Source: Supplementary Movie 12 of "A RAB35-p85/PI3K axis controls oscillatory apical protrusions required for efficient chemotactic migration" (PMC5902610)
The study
The authors silence or overexpress RAB35 in cultured cells and examine actin-rich circular dorsal ruffles on the upper cell surface, and cell movement on flat surfaces, along lines and in three-dimensional gels.

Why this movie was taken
It is one of the tests in a 3D matrix. The cells are MCF10.DCIS.com, an oncogenic variant of the human breast line MCF-10A. They were placed on one side of a chamber holding a polymerised type I collagen gel (2.3 mg/ml) that contained the growth factors HGF and EGF (100 ng/ml each). Left panel: control cells (shRNA Ctrl). Right panel: cells with RAB35 stably silenced (shRNA Rab35). Imaging is time-lapse phase contrast in greyscale, with no fluorescent marker. Frames are 10 min apart over 48 h; the printed clock runs from 0 to 2880 min. Scale bar 100 µm, according to the matching figure. The gel and its edge are not labelled in the frames.

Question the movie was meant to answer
How do control and RAB35-silenced cells behave over 48 h when placed next to a collagen gel containing growth factors?

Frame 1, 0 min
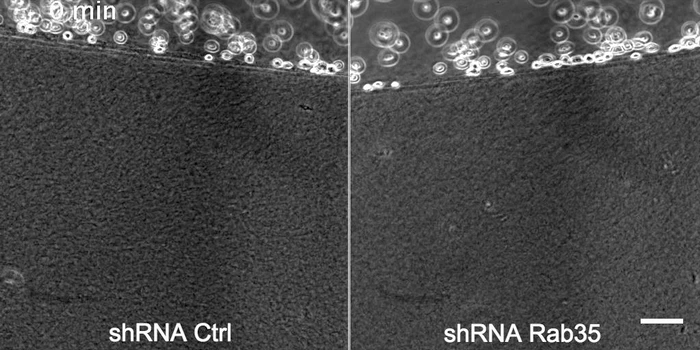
These breast tumour-model cells, MCF10.DCIS.com, face a wall of collagen loaded with the cues that should draw them in. HGF and EGF act through the receptors MET and EGFR, which typically signal through PI3K and Rac to drive branched actin assembly and protrusion. Because the factors start inside the gel, they probably diffuse out and form a gradient that gives direction as well as stimulation. To enter, a cell must grip the fibrils, push protrusions between them, and squeeze its nucleus through the pores or widen them with proteases such as MT1-MMP. RAB35, known from other work to control endosomal recycling and to influence PI3K and actin signalling, could affect several of these steps; the test is whether silencing it changes invasion.

At time zero, neither population has visibly invaded. Cells of both lines are rounded and strongly refractile, as expected of freshly seeded cells that have not spread. Many have come to rest along the boundary of what is presumably the gel, the finely textured cell-free region, while others lie out of focus at different depths behind it. The silenced cells already form a nearly continuous row along part of the edge, probably reflecting seeding, so later counts must allow for unequal starting contact.

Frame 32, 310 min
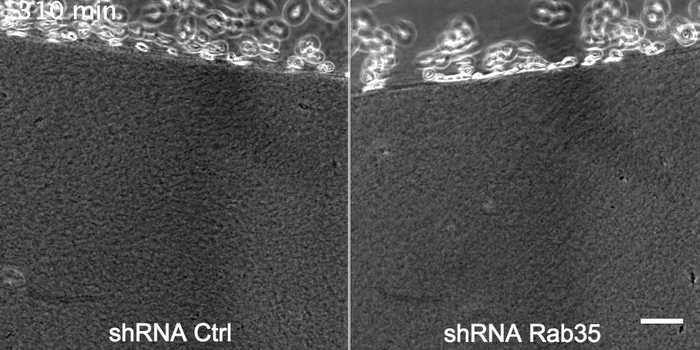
Both populations are attaching, spreading and gathering against the collagen, but neither has clearly entered it after five hours. Cells at the boundary lose their round shape within the first two to three hours and lengthen along the gel face, probably as integrins such as α2β1 bind collagen and actin pushes the membrane outward. They extend along the edge rather than through it, as if the gel surface is easier to spread on than to penetrate. Entry probably awaits stronger traction or protease-opened pores.

Cells behind the front, scattered at first, collect into clumps. Motility and cadherin adhesion could explain this, though settling may contribute, and HGF's cell-scattering effect is not evident yet. Silenced cells join into a flattened, nearly continuous strip along part of the edge, while control cells there remain more separate. Because the silenced cells began with a denser row, this difference cannot yet be credited to RAB35 loss.

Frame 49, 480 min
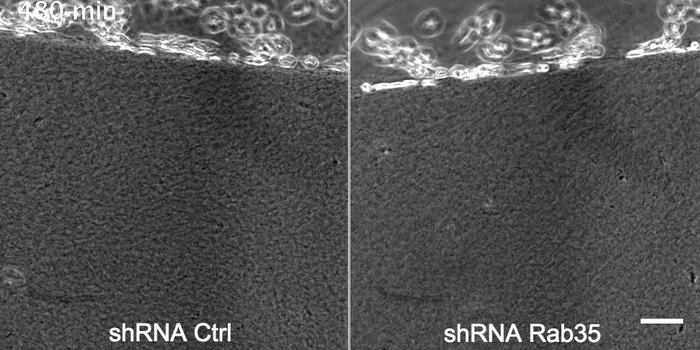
Both populations are now migrating along the collagen face, breaking and remaking contacts with their neighbours, but neither has penetrated it after eight hours. The silenced strip splits into short groups within about half an hour. Elongated cells then occupy edge that had been bare, and the groups rejoin farther along, leaving a new gap elsewhere. Adhesion to the gel and between cells therefore seems dynamic, with actin protrusion and integrin turnover probably driving the sliding.

Control cells do much the same, gathering from a looser row into stacked, lengthened bundles parallel to the edge. This weakens the earlier contrast: the silenced strip was transient, and controls form similar ones. Any effect of RAB35 loss on entry is not yet visible.

The growth factors may be stimulating this motility, but the smooth gel boundary probably guides it sideways while the fibre mesh resists entry. The gel shows no breach. Its texture near the edge has crept roughly 5 µm toward the cells in both panels, and less at greater depth, so both lines may be pulling gently on the collagen, although swelling or relaxation of the gel could look the same.

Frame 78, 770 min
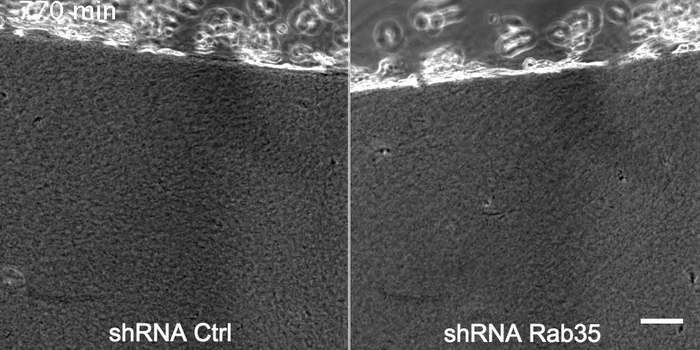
Cells of both lines are packing more tightly against the collagen and flattening along it, but after nearly 13 hours neither has clearly invaded. RAB35-silenced cells change more: they spread along bare edge on both sides, break apart briefly around 620–670 min, then rejoin into a thin, almost unbroken band. Clumps behind them shift and partly merge with it, so recruitment from the rear probably supplies the band along with spreading. Integrin adhesion to collagen and cadherin contacts between neighbours could together stabilise it.

Control cells also lengthen into slender bundles but leave a thinly covered stretch of edge. The difference may reflect faster spreading without RAB35, or simply local cell supply; one field cannot separate these.

A small notch now interrupts the silenced band at the gel face. It could be an early local pull or protrusion, but it may only be a junction between neighbours, since gaps have opened and closed nearby. It should count as entry only if it persists and deepens.

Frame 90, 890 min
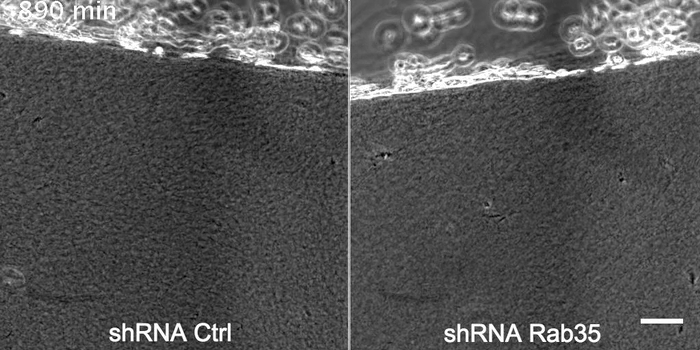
The RAB35-silenced cells are thickening their band and now appear to be deforming the collagen, though none has clearly entered. The gel boundary steps back from them at about 800 min and by 890 min has receded some 12–20 µm, most where the band is thickest. Texture inside the gel shifts the same way by smaller amounts, while the deepest barely moves, which argues for strain rather than stage drift or proteolysis alone. The notch flagged earlier closed within about 20 min, so it was a transient junction, not entry.

A compact clump on the band loosens only from about 830 min and spreads into elongated, stacked layers along the gel face, as cells presumably trade contacts with one another for adhesion to collagen or to the cells beneath. Its spreading therefore follows the first recession and cannot have started it, though added crowding may sustain it. Actomyosin tension along the edge may also be distorting the gel; fine lines that appear behind the band around 830–870 min fit tension but likewise come after the onset.

Control cells keep rearranging sideways, with little displacement of their gel. Unequal cell supply could still explain this contrast.

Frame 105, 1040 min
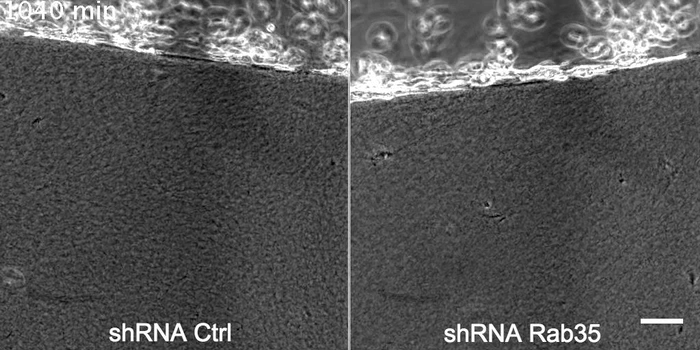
RAB35-silenced cells are building a multilayered strand along the collagen, still without clear entry after more than 17 hours. Their band narrows its remaining gap from about 960 min and closes it by about 1040 min, and slender cells line the edge beyond it. Behind this front, elongated cells stack into layers while a rounded cluster remains on top. Recruitment, rearrangement and perhaps proliferation could all thicken the strand, though no division is clearly visible.

The gel face retreats only slightly more, and marks deeper inside barely move, so the earlier bulk strain has largely levelled off. From about 950–990 min a dark slit opens between part of the strand and the gel, as if the cells are separating from the collagen there. A faint oblique line also runs from one gel defect toward the band, and from about 960 min it stands out more. Tension may be aligning fibres or creasing the gel there.

Control cells gather into separate groups, exposing a dark-lined stretch of edge between them. A faint feature appears just inside their gel around 950 min and persists; it could be a protrusion or local gel distortion, but is too indistinct to count as invasion.

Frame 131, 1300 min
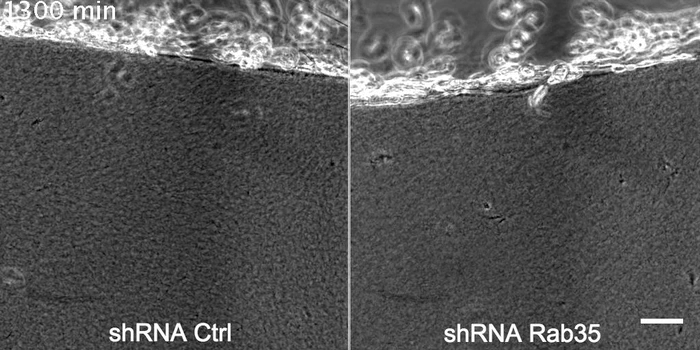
Cells of both lines now appear to be entering the collagen, after about 20 hours. On the RAB35-silenced side, a small rounded body sits at the gel face from about 1080 min and stays there. The invader is a different cell: it emerges from the thin band just beyond that body at about 1230 min, lies inside the gel by 1250–1260 min, and then travels along the gel face at about 2 µm/min, passing beneath the waiting body. By 1300 min it is elongated, extends roughly 70 µm and trails a fan of fine streaks, perhaps retraction fibres. The long delay before any entry and the fast travel afterwards suggest that finding or opening a path limits invasion; actin protrusion, fibre traction and perhaps MT1-MMP could contribute. The cell heads along the dark slit between strand and gel, so it may be exploiting a local separation. The gel beneath the silenced strand also yields by several micrometres more in this interval, so loading of the matrix continues up to entry.

Control cells send out two fainter, out-of-focus bodies, one moving from near the edge to about 100 µm in over roughly 90 min. The faint feature noted earlier was probably a precursor of the other. They could lie within the gel or along its upper or lower surface. So far, RAB35 loss gives no clear advantage in entry.

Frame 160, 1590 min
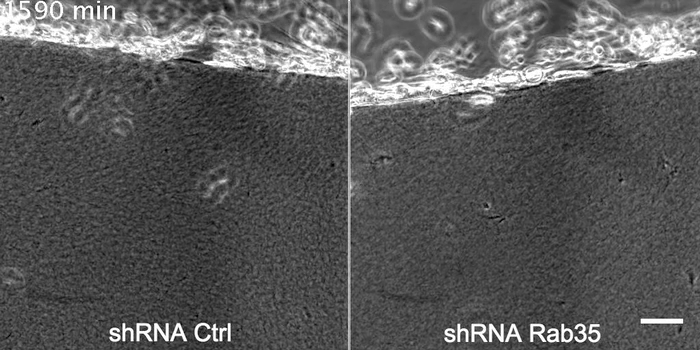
Cells of both lines have moved from entry to migration within, or along a surface of, the collagen, while marks in the gel stay put. On the RAB35-silenced side, what looks like one invader runs close beneath the gel face, then turns deeper and crosses the field edge by about 1590 min. If it is a single cell, it covers roughly 400 µm by 1490 min, about 2 µm/min, alternating compact and elongated shapes. That speed suggests an easy path, perhaps a cleft, rather than slow proteolytic tunnelling. A second body occupies the edge from about 1470 min, and by 1590 min a fainter, separate body lies just deeper than it.

Control cells invade too: the leader moves from about 100 to 250 µm deep, then rounds at 1490 min, becomes two bright spots at 1540 and two elongated bodies at 1590, which is most likely division. A second control invader nearer the edge does the same, rounding at about 1520 min and showing two spots by 1560. Cells can therefore proliferate after entering, so later control numbers reflect division as well as entry. Other faint control cells follow. RAB35 loss may speed individual cells, but controls show no fewer invaders.

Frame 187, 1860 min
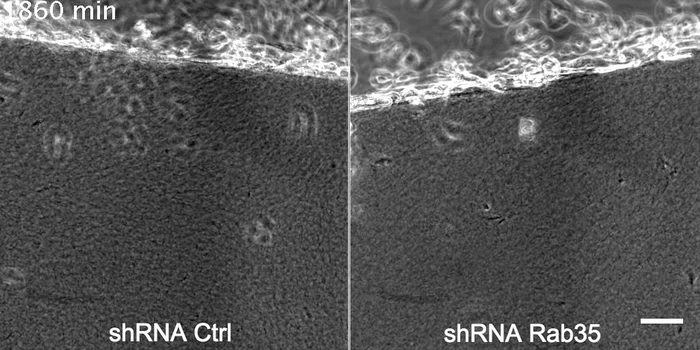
Control cells are spreading through the collagen, or along one of its surfaces, while the visible RAB35-silenced invaders enter and then slow down. The two control daughters seen at 1590 min separate in opposite directions at roughly 0.5 µm/min: one advances to about 380 µm deep, while its presumed sister heads back toward the edge. Polarity was probably reset after mitosis, and any growth factor gradient is too weak here to dictate direction. Another control cell within the cluster rounds at about 1690 min and becomes two spots by 1720, probably a further division. More faint control cells accumulate behind, including a newcomer farther along the edge.

On the silenced side, the invader that had crossed the field edge reappears there around 1610–1650 min at much the same depth, so it is hovering rather than racing inward. The fainter body moves inward until about 1750 min, then drifts back roughly 25 µm. Its brighter companion leaves the edge and creeps at about 0.2–0.4 µm/min, compact and irregular. Their initial path may have ended in denser matrix, or they may lack polarised traction. A thin looped process hangs from the band from about 1610 min, and by 1860 min only a small body remains there. In this field, RAB35 loss still gives no invasion advantage.

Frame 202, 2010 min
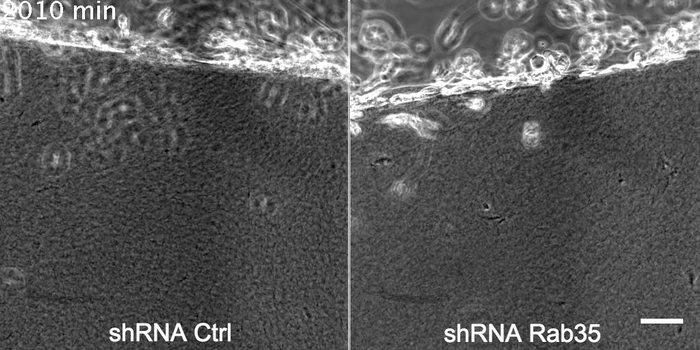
RAB35-silenced invasion picks up again. A large, curved body comes in from the neighbouring gel from about 1870 min, and its convex side sweeps roughly 1.5 µm/min until 1940 min, reaching some 200 µm along the arc. It could be one very stretched cell or cells travelling in file, and may include the invader last seen hovering at this field edge. By 1980 min it has parted: a small, blurred body stays where the deep tip was, another remains at the field edge, and the bulk draws back toward the gel face. The fainter silenced invader meanwhile turns back about 50 µm, so by 2010 min it and the bulk overlap, and the sideways-spread shape holds more than one cell. Actomyosin contraction probably shortens the bulk once its rear hold gives way; cells parting after close contact is an alternative.

Another silenced cell peels off the band around 1910–1940 min, lies parallel to the edge, then rounds just inside the collagen. The earlier bright invader barely moves, so motility varies widely within this line.

The early control leader's deeper daughter retreats by about 70 µm, while faint control cells still accumulate nearer the edge. Controls still look no less invasive by number; the silenced cells differ in their bursts of speed and stretch.

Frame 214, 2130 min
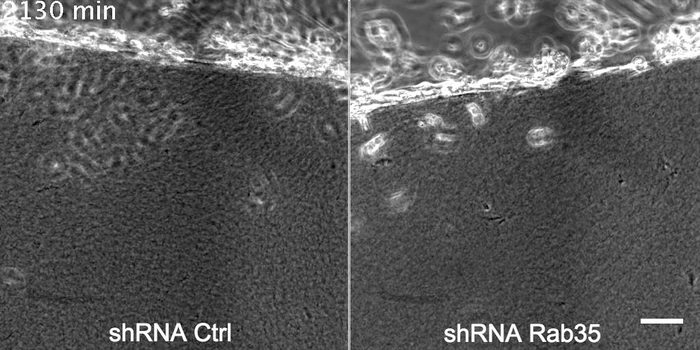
The RAB35-silenced cells are dispersing as individuals inside the collagen, or along a surface of it. The long curved body holds its shape until about 2050 min, then parts into two by 2070 min with a thin strand left between them, so at least two cells were travelling in file. The part farther along then separates into a bright body and a faint one by 2130 min; the faint one is probably the earlier invader that had come to overlap it, not a third member of the file. The strand may be a retraction fibre or an adhesive tether, and HGF, known to loosen junctions, may be aiding the separation. One cell then turns deeper at about 1 µm/min. The cell waiting rounded beneath the edge stretches inward after 2090 min, apparently repolarising, while the earlier bright invader rounds and re-elongates with little displacement. A bright process also appears beneath the band near the field edge from about 2090 min.

Control cells advance as a broad, faint cluster whose deep margin moves up to roughly 50 µm, although its deeper individuals barely move. Out-of-focus overlap prevents counting, so the contrast is single cells against a cluster, not clearly more invasion.

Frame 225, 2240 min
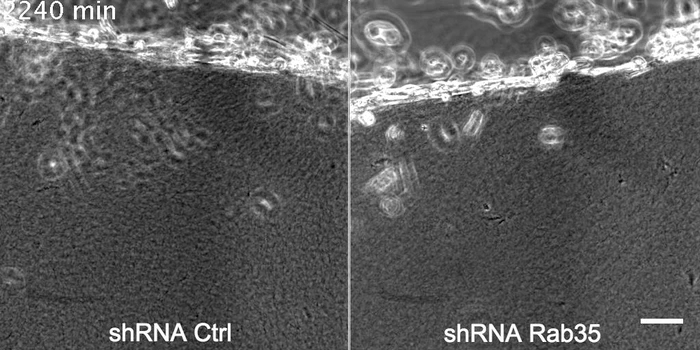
The RAB35-silenced cells are still migrating individually through the collagen or along one of its surfaces, but several now converge. One bright cell moves about 75 µm deeper at roughly 0.7 µm/min. A fainter body appears beside the recently separated pair around 2150 min and travels inward at about 1 µm/min, closing on the bright cell. By 2240 min both lie near a slower, deeper cell that has rounded up. A shared softened path or common gradient could draw them together, though different focus suggests different heights, so contact is uncertain.

Another cell slides about 90 µm, first along the edge and then deeper. It leaves behind a small stationary speck, but the speck was there before the cell arrived, apparently the remnant of the looped process seen earlier, so it is not a torn piece of this cell. A process at the band becomes a bright rounded body just beneath it, a likely new entrant. Others mainly reshape or reorient, so motility remains uneven.

Control cells rearrange into two loose groups, but their deepest margin advances little and their deeper individuals barely move. This favours faster individual migration without RAB35, though not a greater number of invaders.

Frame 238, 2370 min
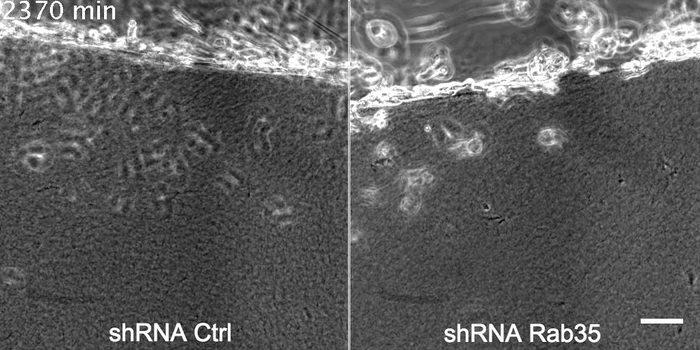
The control cells now disperse through the collagen, or along one of its surfaces, rather than only shifting within a cluster. Their two loose groups spread and partly merge, and the deep margin moves roughly 50 µm. Separate elongated cells travel inward at the side, probably at about 0.5–0.8 µm/min. HGF-driven loosening of junctions could contribute, as could followers using collagen already softened by leaders.

The RAB35-silenced cells meet and part with little net progress. The converging trio overlaps by 2280 min while a cell nearer the edge stretches toward it, then rounds back; by 2330 min separate bodies emerge again, the rounded one almost where it was. Any contact was therefore brief, or the cells passed at different heights. Nearer the edge, another cell reaches a neighbour, and a fainter body joins them around 2330–2350 min. Short processes from the band beneath its thickest part suggest further attempted entry.

This weakens my earlier reading that RAB35 loss gives consistently faster individual migration.

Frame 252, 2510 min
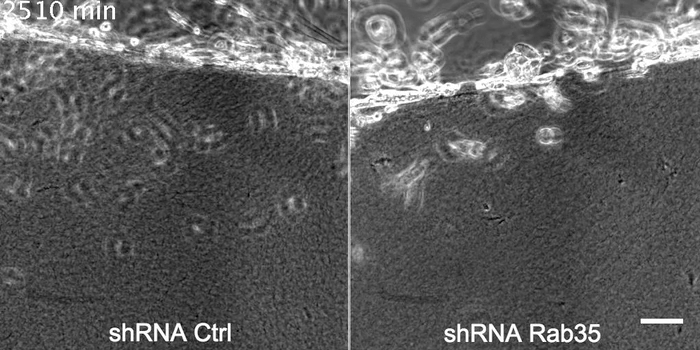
Control cells now carry the clearest inward migration, while RAB35-silenced invaders mostly reshape in place as new cells break in behind them. At the control front, faint cells leave the broad cluster singly: the margin on one side advances roughly 100 µm, about 0.7 µm/min, to some 470 µm deep, and other separate bodies appear beyond the group. These newcomers are now deeper than the early leader's daughter, which barely moves. Two controls draw close around 2420–2440 min, then part, so contacts remain short-lived.

Among silenced cells, those farther in overlap, extend a process that later withdraws, and turn with little net travel; protrusion is probably not being converted into lasting traction. Another sits at the field edge about 350 µm deep, so the visible group is not the deepest. The early bright invader, rounded about 100 µm inside the gel, shows a second overlapping outline that becomes two clear lobes by 2490–2510 min. Division would fit, so its immobility may partly reflect mitosis, but a second cell at another height is possible. Short processes beneath the thickest band become two substantial bodies in the gel, confirming further entry. The slit along the edge also opens near a thinned stretch of band, which suggests that local separation, perhaps driven by traction, is easing access.

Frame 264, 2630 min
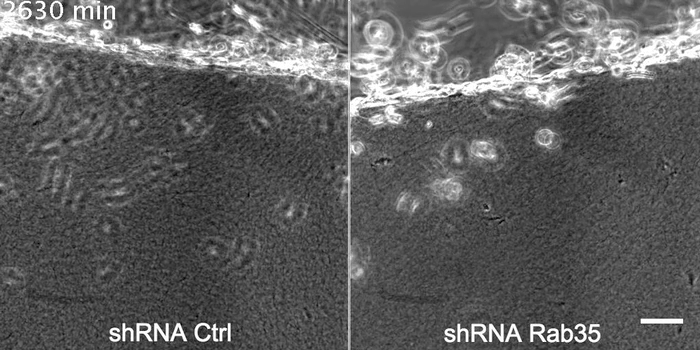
Control cells keep moving inward as single cells, while RAB35-silenced cells mostly change shape and part from one another. Three deep control bodies each gain roughly 60–75 µm, about 0.5 µm/min; two end up side by side, and another faint cell follows the third, now the deepest at about 520 µm. The early leader's daughter, well behind them, still stays put.

On the silenced side, a deeper pair lines up into one spindle by 2550 min. Its bulk then compacts at the shallower end, thin tails draw out behind, and by 2590 min a small rounded body is left about 100 µm away. Two cells losing contact, with actomyosin retracting their processes, probably explains this. The larger cell does not stay there: by 2630 min it has moved on some 50 µm, obliquely deeper. Nearer the edge, cells that had met around 2280–2350 min separate again into bright and faint bodies at different focus, so they are neighbours rather than products of a new division. Another silenced cell at the field edge reaches about 380 µm deep by 2630 min.

The two-lobed early invader still shows two overlapping outlines, one now shifted around the other, which keeps division or two stacked cells both possible. The band closes its gap by about 2570 min, and a small bright group just beneath it splits into a short row along the edge.

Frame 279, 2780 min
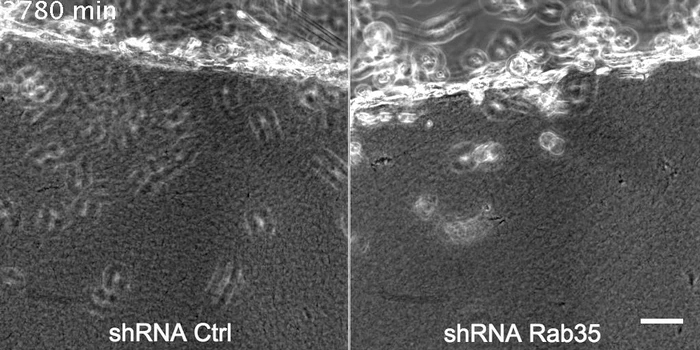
A RAB35-silenced cell turns reshaping into real travel here, while control cells keep moving inward in greater numbers. The larger cell of the deeper silenced pair flattens from about 2680 min into a broad crescent over 100 µm wide, and its body moves roughly 100 µm deeper at about 0.7 µm/min. One arm stays at a gel defect, perhaps as an adhesive anchor. So wide a front suggests Rac-driven lamellipodial spreading on a surface or in a cleft, as a cell confined by mesh would usually be narrower.

Its companion moves little. Nearer the edge, a faint cell withdraws thin tails and overlaps its bright neighbour. The two-lobed early invader is now a bright rounded body with a fainter one offset beside it, so two cells are present there, whether sisters or neighbours at different heights. A bright process emerges beneath the band from about 2730 min, probably another attempted entry, and the short row of cells beneath the band lengthens along the edge without going deeper.

Among controls, one cell advances about 110 µm and joins a deeper one, which also moves inward. Others follow, so invasion still shows no clear gain from RAB35 loss.

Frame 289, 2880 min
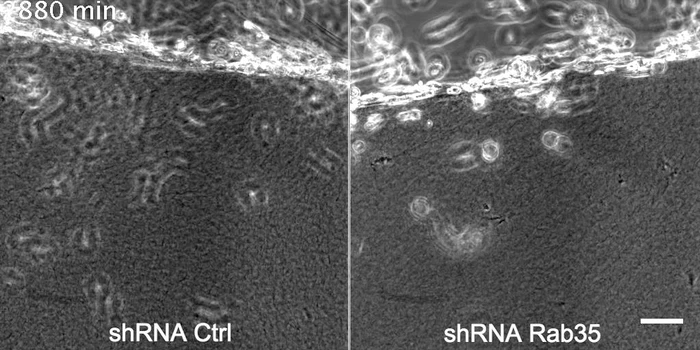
The control cells end the 48 h deeper and probably more numerous in the collagen, or along one of its surfaces, though their inward bias is loose. The deepest visible ones end roughly 570–580 µm from the edge, one of them having gained about 70 µm more, while the early leader's daughter turns back by roughly 60 µm.

The RAB35-silenced cells again mostly reshape. The crescent-shaped cell releases its arm from the gel defect and compacts, so any adhesion there was temporary. Its body creeps only about 20–30 µm deeper, to roughly 350 µm, as a faint process stretches toward its rounded neighbour. A bright cell nearer the edge separates from its companion and rounds sharply by 2860 min, from lost traction or mitotic entry, and a body beneath the band rounds too. The two overlapping bodies of the early invader elongate slightly but stay together.

RAB35-silenced cells can therefore enter, and some passed in and out of the field at its edge, reaching about 400 µm at most while visible. This field suggests less sustained inward travel. Weakened PI3K-dependent steering could explain that; unequal seeding and focus, and one field per line, leave it unproven.

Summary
MCF10.DCIS.com cells meet a growth factor-loaded collagen wall that they must grip, deform and enter. Both lines begin rounded at its edge (0 min), then spread and slide along it, making and breaking contacts, probably through integrins, cadherins and actin protrusion. By 890 min the RAB35-silenced band has thickened and its gel face has receded, yet neither line has clearly entered. Clear entry begins in both at about 1210–1250 min, so starting a path seems to be the slow step, perhaps requiring traction, proteolysis or a local cleft. Control cells then accumulate as a faint cluster (1860 min), partly by dividing inside the gel (1490–1720 min), disperse (2370 min) and spread widely as single bodies, the deepest roughly 570–580 µm in by 2880 min. Silenced cells enter as fewer, discrete bodies. They move in bursts, meet, part and often reshape in place; the deepest ends about 350 µm in, and one at the field edge reached about 400 µm (2640 min). Some cross that edge in both directions, so their tracks are incomplete.

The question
The movie answers partly. Both lines gather along the collagen and enter after a long delay, so RAB35 is not strictly required for entry under this knockdown. By the end, control cells look more numerous, more widely spread and deeper; compare 1860, 2370 and 2880 min. Silenced cells move, sometimes quickly, but convert less of that motion into inward travel. This fits a role for RAB35 in persistent or directed invasion, possibly through PI3K signalling, but the movie shows neither the gradient nor signalling. Control numbers also include daughters of cells that divided after entry. There is one field per line, starting density differs (0 min), and out-of-focus control cells may lie on a gel surface.

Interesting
First, gel texture creeps toward the cells in both panels at first (about 5–9 µm by 650 min). Beneath the silenced band it then reverses: the gel face steps back from about 800 min, 12–20 µm by 890 min, and near-edge marks travel about 25 µm in all by 1300 min, with smaller shifts deeper. The control gel shows no such reversal before 900 min and returns by only a few micrometres at most later. The cells may load the matrix mechanically before invading. I am fairly confident of the strain, but not of its cause or its link to RAB35. Bead-based traction mapping with myosin or protease inhibitors would test it.

Second, silenced cells alternate bursts of about 1–2 µm/min with long stalls and reversals. Motility may be intact while polarity is unstable. Confidence is moderate, because cells overlap, cross the field edge and few can be followed. Tracking nuclei in gels with graded or uniform HGF and EGF, with RAB35 rescue, would separate steering and division from speed.

Third, invading controls stay blurred while silenced invaders are often sharper, so the lines may travel at different heights. Confidence is low, since gel mounting or focus could explain it. Confocal stacks with labelled collagen would show whether cells are embedded, in clefts or on a surface.

